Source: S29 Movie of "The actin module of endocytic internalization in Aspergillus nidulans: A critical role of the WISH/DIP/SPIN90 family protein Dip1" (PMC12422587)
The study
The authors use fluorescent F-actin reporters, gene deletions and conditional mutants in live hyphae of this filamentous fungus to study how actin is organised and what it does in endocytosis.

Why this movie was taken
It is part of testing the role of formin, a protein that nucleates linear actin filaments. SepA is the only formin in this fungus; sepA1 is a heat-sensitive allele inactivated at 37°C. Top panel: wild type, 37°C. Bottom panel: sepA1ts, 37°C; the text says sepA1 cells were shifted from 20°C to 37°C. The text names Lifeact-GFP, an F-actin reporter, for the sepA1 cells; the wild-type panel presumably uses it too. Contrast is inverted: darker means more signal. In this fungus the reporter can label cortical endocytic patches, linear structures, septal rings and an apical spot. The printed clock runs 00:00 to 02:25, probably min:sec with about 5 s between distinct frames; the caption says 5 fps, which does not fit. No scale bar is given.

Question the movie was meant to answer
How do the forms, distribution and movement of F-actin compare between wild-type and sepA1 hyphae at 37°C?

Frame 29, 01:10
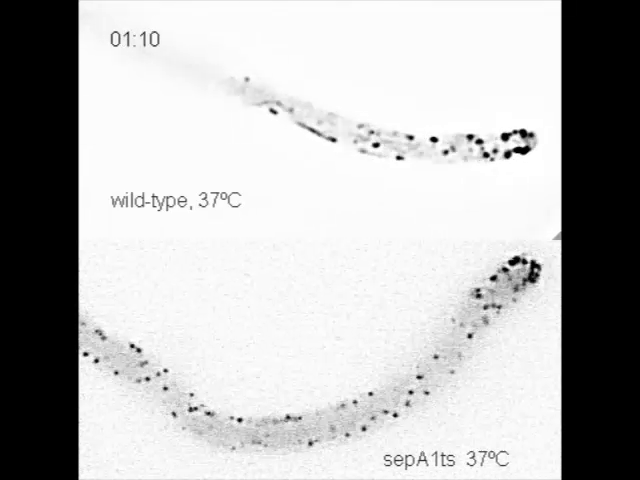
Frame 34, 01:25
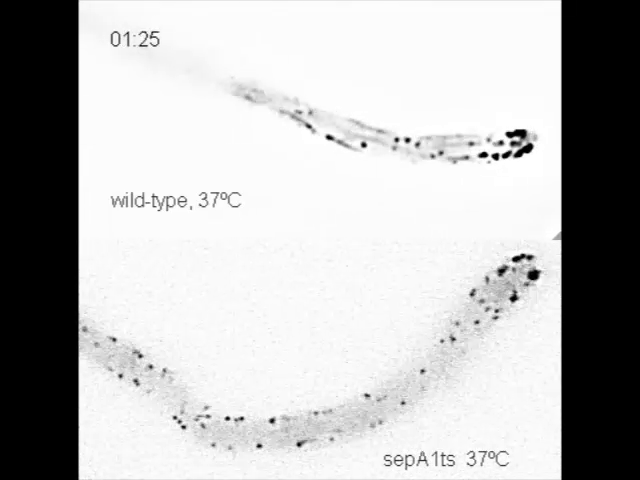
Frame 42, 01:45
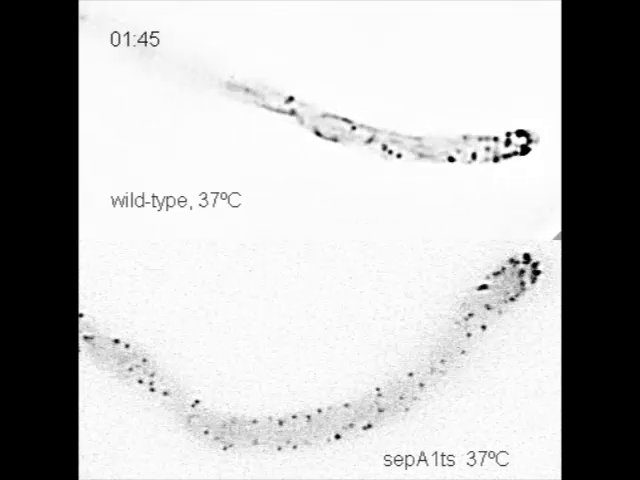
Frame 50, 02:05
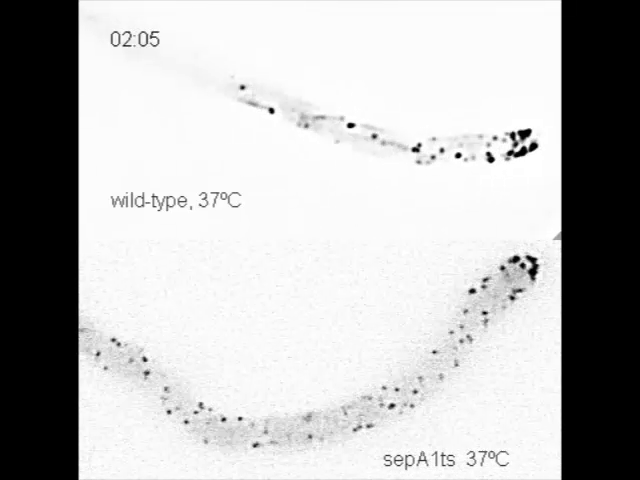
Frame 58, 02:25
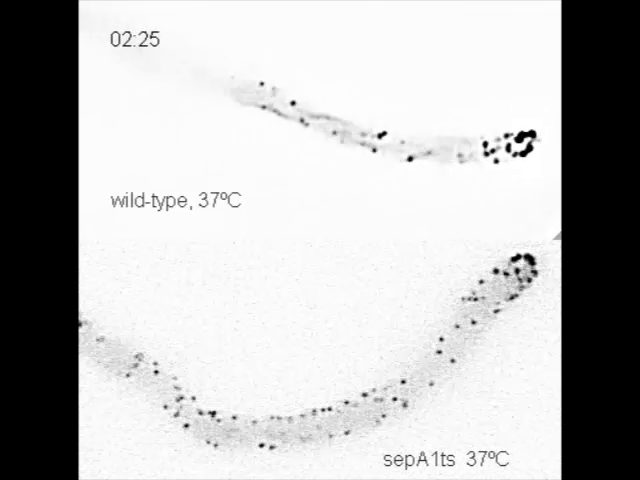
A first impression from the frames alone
Two cables enclose a spindle-shaped space that itself moves rearward. Seen: from about 01:35 two strands bow apart and converge at the rear, and until 01:55 the whole outline shifts back by more than half a hyphal width in 10 s before fading at 02:00-02:05. Because the outline moves, the cables are not merely draped over a fixed obstacle. Inference: they may cage and carry an unlabelled organelle (nucleus, vacuole, mitochondrion), or the shape may be two bundles joined at their ends and carried together. Either would be unexpected cargo or architecture for these cables, for which no cargo is labelled here.

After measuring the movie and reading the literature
Two sliding actin bundles briefly outline a lens
In one fungal thread, two actin bundles on opposite sides drift backward and shorten while briefly outlining a lens shape, but nothing measured shows that they are joined or that they carry anything.

What cannot be decided comes first. This is one event in one hypha, without depth, organelle marker or scale bar. Whether the strands are joined, or hold something, is untested.

The lens itself is visible. From 01:40 to 02:00 two actin strands on opposite flanks of the wild-type hypha bow around a space and move backward. It is not drift: the hyphal outline shifts by at most 0.6 px and the tip stays put. Over 20 s the rear end of the upper strand moves 21-36 px and the lower 17-26 px, depending on threshold, in a hypha about 31 px wide. The first reader's 'more than half a width in 10 s' holds only for the upper strand at low thresholds.

One of my own results did not survive checking. I first measured the upper strand moving twice as fast as the lower and took this as evidence against a shared load. With five thresholds and a second correlation method the difference shrinks to 1.2- to 1.75-fold, and in the first 10 s correlation gives 13 px for both. Coupled transport is therefore not excluded.

Other evidence still favours a simpler reading. Both strands are present as straight flank cables before the lens, and both shorten as they move. The outline is closed only at about the grey level of cytoplasm, and not at all at 01:50, although f40-42 are at the upper end of closure values in this hypha. The interior is no emptier than other midline regions, but that test had no positive control. That the outline moves does not show cargo, since these cables themselves travel.

The paper describes such travel: 'worms' leave the tip region (Fig 4E-G), and one is apparently two parallel cables (Fig 9E). In S10, at 37°C, a worm bends, loops and opens into parallel strands while drifting. Of five other movies, one shows this clearly, two partly, and none shows a hypha-wide lens in sampled frames. An earlier paper saw split cables carried rearward along microtubules in this fungus (PMC4860496).

Nuclei are labelled only in S2. Long strands lay on both sides in 3 of 338 nucleus observations and on one side in 73; at one image per 2 min this neither shows nor excludes a brief cage. Figs 14 and 16, which show the sepA1 experiment, contain no lens.

I commit to two neighbouring worms (about 65%), then one joined or forked pair (25%), then organelle association (10%). What is new is one arrangement of a known structure. Fast two-colour z-stacks would settle it.

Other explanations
(1) One forked or looped worm, or two bundles joined at the rear and carried together: about 25%. For: similar displacements; forms of this kind in S10 and S21. Against: a rear gap of about 10 px at f44 and separate straight strands beforehand. (2) Strands draped over or carrying a nucleus, vacuole or mitochondrion: about 10%. For: plausible organelle size (about 40-50 by 20 px) and roughly common motion. Against: interior no emptier than elsewhere (unvalidated). In S2, an automatic count found long strands on both sides of the nucleus in 3 of 338 nucleus observations over 41 time points and on one side in 73. So flanking on both sides is rare but does occur; those 3 were not inspected by eye, and S2's 2-min interval would miss a 20 s event. S2 also shows one closed actin loop between two nuclei at 00:20, unexplained. (3) Drift: excluded. (4) Splice: excluded.

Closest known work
PMC12422587 (opened; nearest): same rearward-moving worms, including one of two parallel strands in srv2 deletion; left as new is only the lens-like arrangement across the wild-type hypha, once. PMC4860496 (opened, passages): long A. nidulans cables occasionally split and the rear piece is transported toward the hyphal body along microtubules; no paired outline or cargo. PMC8015250 (not opened; abstract opening only): actin-cable-dependent nuclear movement in fission yeast, toward tips. PMC2605553 (not opened; abstract opening only): model of For3 cables with retrograde flow.

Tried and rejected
Twofold speed difference as proof of independence: withdrawn, not robust to threshold or method. Closed outline: not above cytoplasm level. Emptied interior: not found, test unvalidated. Drift and splice: excluded. S2 nuclei: 3 of 338 flanked on both sides, not decisive. A first straightening fit failed and was redone. Checks failed because folders were not yet open.

